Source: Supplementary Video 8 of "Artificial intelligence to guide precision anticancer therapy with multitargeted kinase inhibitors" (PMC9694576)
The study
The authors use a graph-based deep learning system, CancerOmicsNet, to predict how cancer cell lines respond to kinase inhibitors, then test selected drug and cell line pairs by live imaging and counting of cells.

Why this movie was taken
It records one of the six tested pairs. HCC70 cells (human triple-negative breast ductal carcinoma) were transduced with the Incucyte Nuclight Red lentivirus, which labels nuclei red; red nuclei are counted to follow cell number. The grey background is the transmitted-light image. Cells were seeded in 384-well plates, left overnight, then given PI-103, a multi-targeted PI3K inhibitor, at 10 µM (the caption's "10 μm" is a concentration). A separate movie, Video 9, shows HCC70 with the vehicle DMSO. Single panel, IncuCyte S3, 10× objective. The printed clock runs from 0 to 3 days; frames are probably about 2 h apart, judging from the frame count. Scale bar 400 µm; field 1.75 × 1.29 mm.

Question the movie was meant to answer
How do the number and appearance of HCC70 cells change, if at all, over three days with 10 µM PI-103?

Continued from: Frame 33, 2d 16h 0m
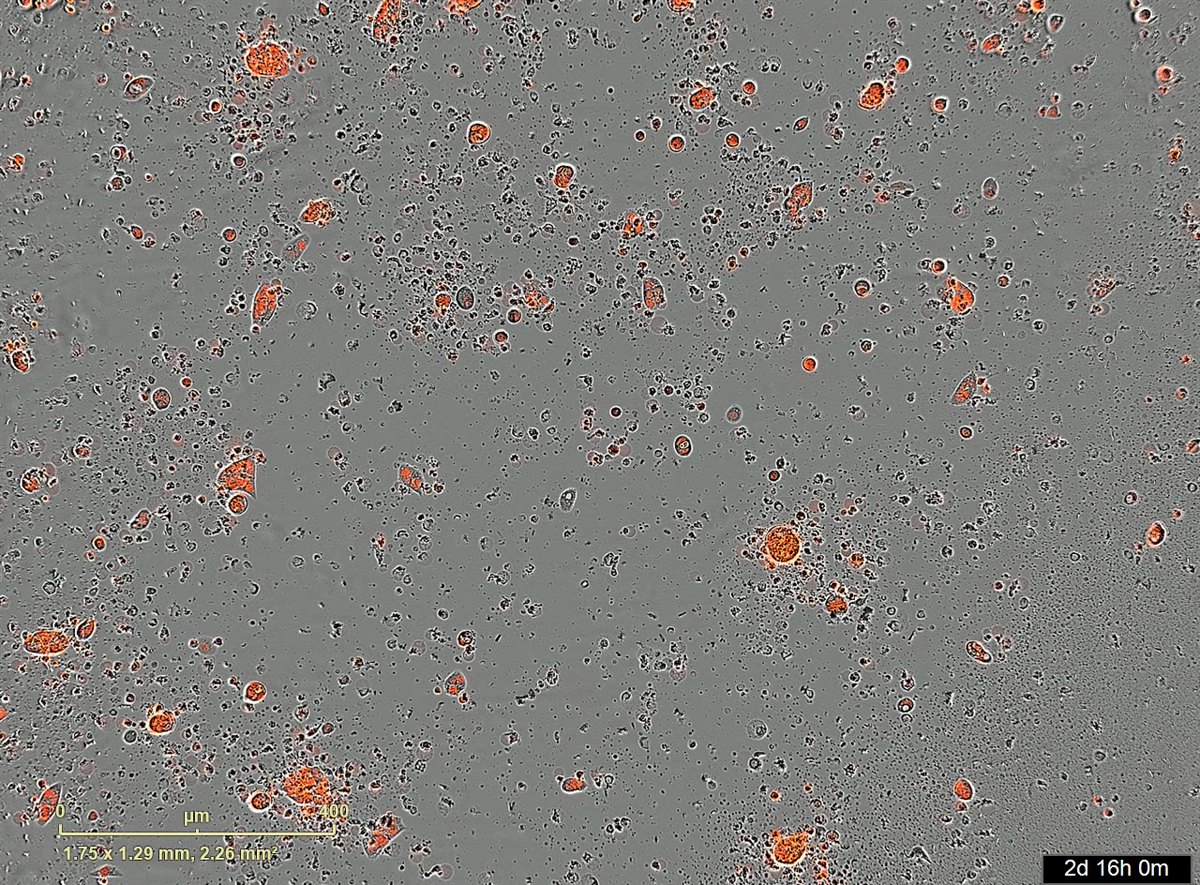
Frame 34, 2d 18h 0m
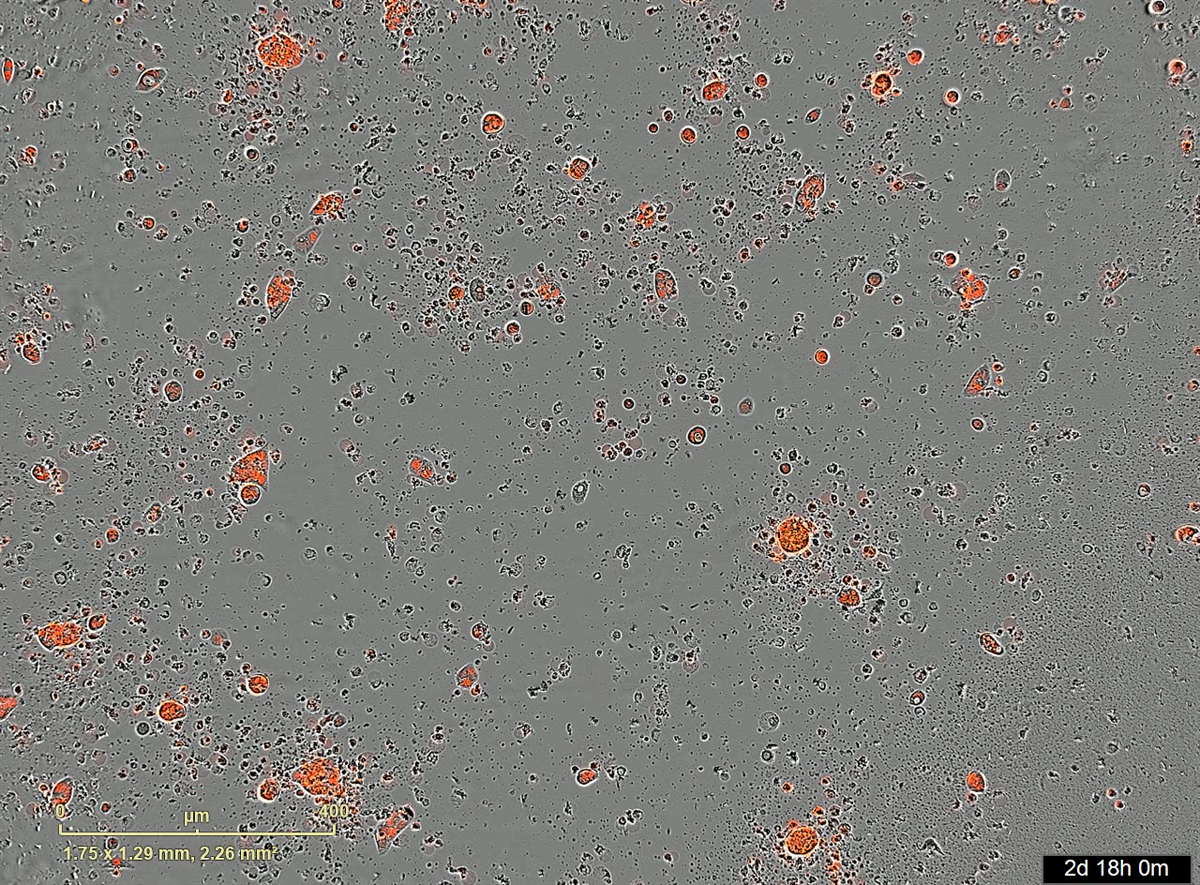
The surviving HCC70 groups mostly hold or contract, so slow attrition without replacement continues at 2d 18h. At the lower-left edge of the field, the long spindle that had stayed stretched since about 2d draws in its ends and becomes a short, compact body, losing an anchorage that had held for many hours. Near the left edge, a round clump now consists of a small labelled core beside a pale round body and loose fragments; the core itself barely changes in these two hours, so whatever cells it lost, probably by death or detachment, went earlier.

The small tapered group beside the left-edge island rounds up, while the island itself becomes more wedge-shaped, so adhesions give way in one group and still bear tension in its neighbour. The pair near the bottom pulls into a compact oval, so its spreading was brief and offers no support for recent division.

The concave triangular island and the flat two-nucleus group keep their shapes, showing that some cells still anchor firmly under PI-103. The large lower-left island neither widens clearly nor regains a crisp border, which favours shedding slightly over spreading. I see no clear divisions; labelled material newly at the left edge enters through a field shift.

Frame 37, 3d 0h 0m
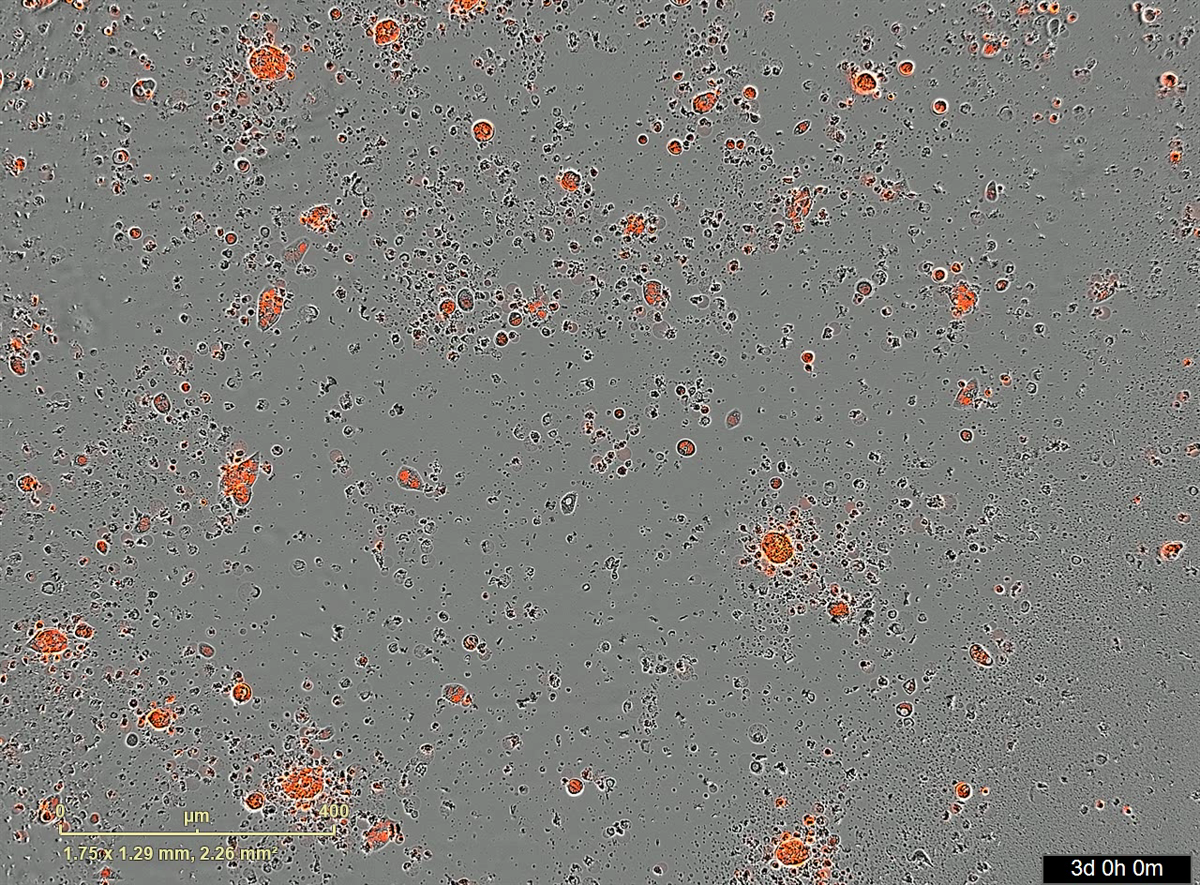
The HCC70 survivors end the three days still attached but eroding, with loss now reaching a well-anchored island. The concave triangular island left of centre loses its smooth edge by 2d 20h as labelled bodies gather at its top, probably dying cells. The round clump beneath it flattens and joins it by 2d 22h, leaving one ragged, elongated group, so my earlier "pressed together without merging" held only until now, and cell–cell adhesion still works.

At lower left, a smooth round clump becomes a smaller core ringed by labelled fragments by 2d 22h. The round body that the large right-hand island released more than a day ago loses its nuclear label by 2d 20h, so it probably dies. The spindle-shaped group near the right shrinks and turns ragged, continuing a gradual loss. The small cell at lower left that had just flattened, and the two-nucleus group, keep their nuclei and flat outlines to the end, so some cells withstand three days of drug.

I saw no clear divisions at any stage. Labelled area is now about half its starting value, whereas vehicle-treated HCC70 cells have grown into broad, branching sheets and large compact islands over the same time. Growth suppression with slow, patchy death is thus specific to the PI-103 well, as expected from PI3K/mTOR inhibition, though pathway activity was not measured.

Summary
HCC70 cells probably attach through integrins and hold together through cell–cell junctions. They are PTEN-null (PMC7411640), so growth and survival probably lean on PI3K/Akt/mTOR signalling. Under 10 µM PI-103, spreading still works at first: rounded clumps flatten, merge and become angular islands, and labelled area rises about 20% by 10 h. Adhesion and actomyosin traction therefore do not depend wholly on the inhibited pathway, but the islands stay isolated, whereas vehicle-treated cells link into branching sheets by 14 h. From about 14 h contraction and loss take over. The branched upper-right group breaks into labelled bodies by 22 h, a central clump sheds bodies from 1d 4h, and the large right-hand island releases a labelled body by 1d 14h. That island shrinks from about 6,100 µm² at 14 h to 1,900 µm² at 3d. Some groups recover: a small round cell or cluster flattens at 2d 12h, and it and a two-nucleus group stay spread to the end. By 3d most survivors are small, compact, labelled groups ringed by loose bodies. Lost PI3K/mTOR signalling probably prevents growth and survival of many cells, but cell cycle and pathway activity were not measured.

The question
Yes, the culture declines. Labelled area falls to roughly 55–60% of its starting value by 3d (about half of its 10 h peak), while in the DMSO movie it holds or grows by up to about 1.6-fold, depending on how label is scored. The HCC70 movie with another inhibitor, GW2580, also gains area. This makes bleaching or general culture failure unlikely as the main cause. Appearance changes from flat islands to compact or ragged groups amid debris; DMSO islands partly compact too, but into large, growing masses. The response looks like growth suppression with slow, patchy loss. In other basal-like lines PI3K inhibition induces apoptosis while rapamycin only stops growth (PMC2656897), so the PI3K arm may drive the losses here. Limits: this well starts sparser and rounder than DMSO (about half the labelled area), one field is shown per condition, the time from dosing to the first frame is unknown, and overlapping nuclei mean that labelled area is not cell number. I saw no clear divisions, but frames 2 h apart could miss them.

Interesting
Large islands gather dense halos of loose bodies. Around the large right-hand island they become about twice as dense between 0 h and 3d, and change little farther out. At least some come from the island itself: one labelled body bulges out at 1d 12h, separates by 1d 14h and loses its label by 2d 20h. Trapping of drifting debris may add to this. Annexin V or caspase-3/7 reporters with confocal imaging could tell whether cells die before or after they leave.

A few labelled cells persist beside fragmenting groups, both round ones in the upper right and flat ones at lower left and near the centre. The flat ones, able to hold the plastic, are the better candidates for drug-tolerant survivors; the round ones could be quiescent or dead but intact. Single-cell tracking, a viability dye, a FUCCI cell-cycle reporter and drug washout would distinguish these.

Fine particles build up at lower right from the first hours, more than doubling by 1d and reaching over three times the starting number by 3d. The same area in the DMSO movie shows no net rise. They could be cell fragments carried there, or PI-103 precipitate, which would lower the effective dose. The accumulation is clear; its identity is a guess. Cell-free wells with PI-103, and measurement of dissolved drug, would test it.

